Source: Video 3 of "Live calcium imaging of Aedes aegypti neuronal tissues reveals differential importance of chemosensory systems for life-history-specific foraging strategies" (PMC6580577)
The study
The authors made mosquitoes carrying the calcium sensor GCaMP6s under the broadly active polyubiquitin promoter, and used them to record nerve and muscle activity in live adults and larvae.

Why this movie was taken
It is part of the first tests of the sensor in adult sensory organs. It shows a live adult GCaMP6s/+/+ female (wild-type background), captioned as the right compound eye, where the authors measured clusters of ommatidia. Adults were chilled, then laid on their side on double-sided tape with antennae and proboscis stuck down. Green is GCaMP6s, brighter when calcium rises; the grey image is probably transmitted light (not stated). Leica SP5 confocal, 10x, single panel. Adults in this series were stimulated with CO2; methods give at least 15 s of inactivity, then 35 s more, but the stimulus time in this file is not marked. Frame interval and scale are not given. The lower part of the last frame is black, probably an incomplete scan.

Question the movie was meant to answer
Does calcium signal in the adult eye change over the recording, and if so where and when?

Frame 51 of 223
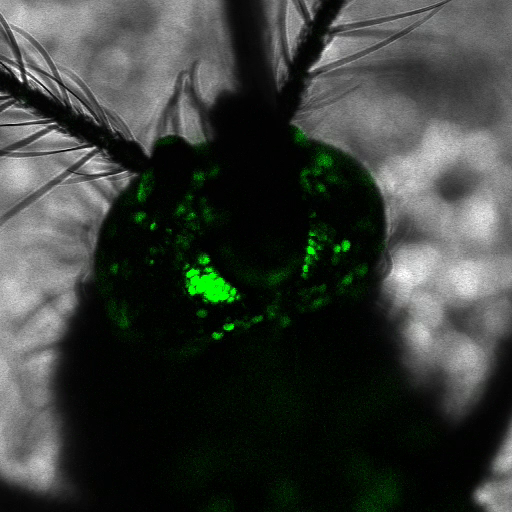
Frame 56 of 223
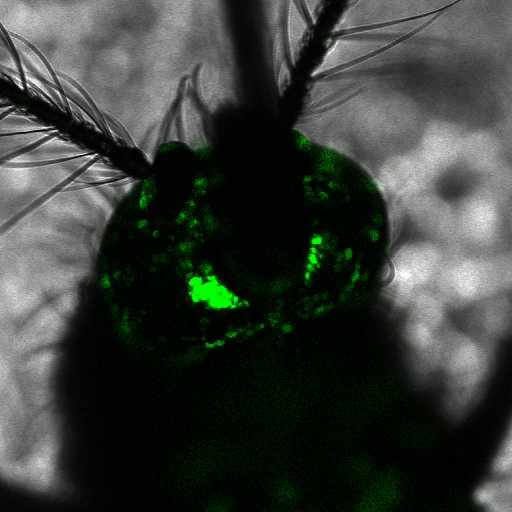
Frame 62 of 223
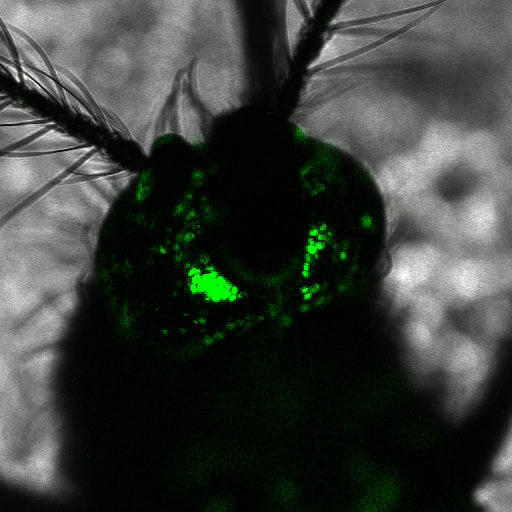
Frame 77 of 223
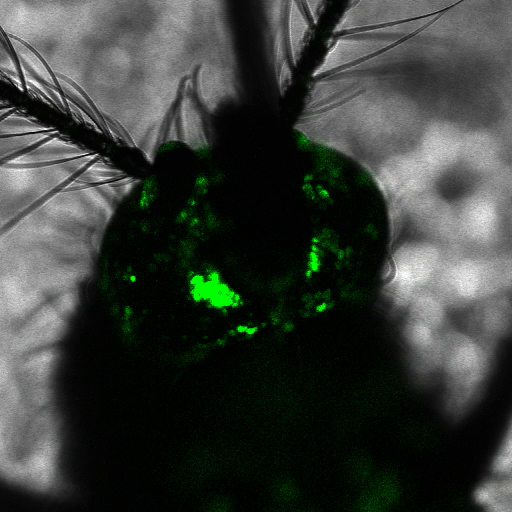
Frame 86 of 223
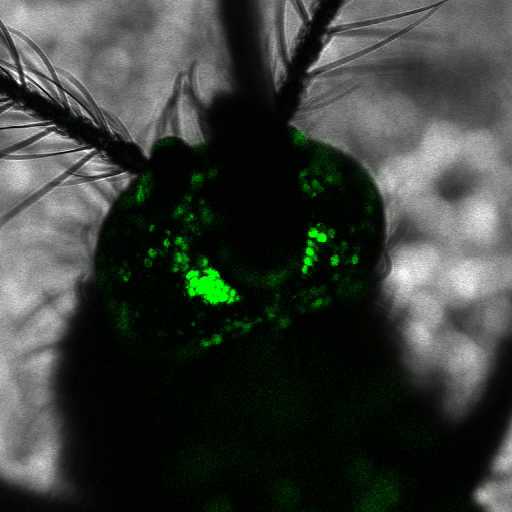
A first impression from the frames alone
One ommatidium fires four near-identical transients, apparently once every third head pull. Seen: this unit flares near frames 45, 94, 150 and 211. Each flare rises within about two scans, fades over about ten, and leaves the signal near baseline in between. The intervals are about 49, 56 and 61 frames. My notes put the eleven head pulls near frames 19, 37, 56, 77, 94, 112, 131, 150, 175, 191 and 209, so the flares fall with or after pulls 2, 5, 8 and 11. The first comes several frames late, while the last three lie close to a pull. Inference: a slow local oscillator may be loosely coupled to the movement rhythm, for example a refractory support cell or photoreceptor that recovers over three cycles. Four events are few and the match may be chance. A purely optical effect of the pull should recur at every pull.

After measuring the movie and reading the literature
Mosquito eye spots flash independently of head pulls
In one live mosquito, a small eye spot flashes four times almost identically, but so do at least 56 separate spots in the eye, each with a pause after every flash and no detectable link to the head movements.

The flashing spot is real. With the eye registered on the bright cluster, the unit behind it lights up four times in the recording, with half-rises at frames 43, 92, 149 and 209. Each event rises in about two frames, decays with a time constant near four, and peak height varies by only 4%. Few pixels saturate. Between events the spot is dim and unrelated to head displacement, so movement does not create the flashes.

The proposed link to every third head pull is not supported. Three of four flashes start close to a pull and one is seven frames late. Shifting them around the recording gives equally tight phase in 22% of cases; a looser count gives 4%, before allowing for the choice of this unit. Only 1 of 70 units tested passes 5%, and 326 late events from 79 units are spread over the whole pull cycle. The same measure gave strong locking in two of three movement-driven control spots. Four events cannot exclude a weak effect.

What remains is a general feature of this eye. At least 56 well-separated spots (79 before removing close pairs) make similar transients, with a median interval of 42 frames. They are not memoryless, but they are not shown to be clocks: random waiting after a pause of about 24 frames matches the median regularity, and 15 of 51 units are irregular. After frame 60 the separated spots coincide no more than chance predicts. In the first nine frames 55 of 79 units fire; these then give one event in frames 12 to 32, where about 23 would be expected at later rates, and their next gap is longer than usual (54 against 42 frames). The examined unit was not among them.

The timing is seen; the cause is untested. Local refractory calcium spiking is the simplest reading, but the scanning laser, chilling, mounting, light or CO2 may provoke it, and ubiquitous expression cannot identify the cell. There is one animal, no dark control and no known frame interval.

The authors already describe ommatidial fluorescence as highly stochastic in four replicates and suggest visual responses. Their supplementary image would not open; Figs 1 and 2 do not show the adult eye. Spiking with a recovery time is known in other cells. Only the single-unit timing in a mosquito eye is possibly new. A recording with varied laser power, in darkness, with a cell-specific sensor would settle the cause.

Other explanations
1) One-in-three pull coupling (first reader). For: 3 of 4 onsets near a pull, post-hoc p=0.039. Against: unit phase p=0.22, 1 of 70 units below 0.05, flat population phase. About 0.05 for this unit; weak coupling cannot be excluded with four events.
2) Optical or motion artefact. Against: maxima at seven other pulls 11-22 vs flares 160-186. About 0.02.
3) Visual responses of photoreceptors (authors). For: it is an eye, and ambient light was not recorded. Against: pauses in each unit and no shared timing between neighbours at 10-25 px; fly photoreceptor calcium is much faster. About 0.15.
4) Provoked by laser, light or handling. For: 55 of 79 units fire in the first 9 frames, then pause. Against: nothing here tests it; true scan start and CO2 time unknown. About 0.4, and compatible with local refractory firing.
5) Memoryless random firing: rejected. Random firing after a roughly 24-frame dead time: not rejected, and the simplest timing account.

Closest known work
Nearest: PMC6580577 (source; text passages, S1 legend and Figs 1-2 opened): same movie, stochastic ommatidial fluorescence in 4 replicates. What is left as new is only the single-unit timing: stereotyped events, a long pause after each, no detected pull locking or neighbour synchrony, in one animal.
PMC2917103 (passages opened): calcium spikes as random initiation after a deterministic recovery time, including astrocytes; same timing rule, not insect eye.
PMC5472182 (passages opened): GCaMP6f in Drosophila photoreceptors in vivo; large, fast, light-driven; differs in speed and cell type.
PMC5470715 (passages opened): Drosophila cone cells as glia-like support; no calcium imaging in the passages found.
Calcium waves in Drosophila pupal interommatidial cells: from memory only, not returned by searches 15 and 19.

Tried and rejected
My first draft called these quasi-regular clocks or oscillators, on the strength of a 12-frame dead-time surrogate. A 24-frame dead-time renewal model reproduces the median regularity (p=0.37), so that claim is withdrawn. The examined unit alone is regular at p=0.01 to 0.05 depending on dead time, from three intervals and chosen after the fact.
Measurements against my reading: 15 of 51 units are irregular (CV above 0.4); coincidence is above chance below 10 px (0.178 vs 0.089), probably split spots, and slightly above at 25-60 px (0.094 vs 0.077) and beyond 60 px (0.087 vs 0.081); the excess is absent in separated units after frame 60, a test that omits the early frames. The loose near-pull count gives p=0.039. One of three positive-control spots was weakly phase-locked. 24 of 79 units had no early event, the examined unit among them.
First registration attempt failed on a software option; replaced, median match 0.978. One failed onset estimate in a check was removed afterwards. Antenna and mouthpart movies have repeated frames and slower or motion-driven changes, so were not used as replicates.

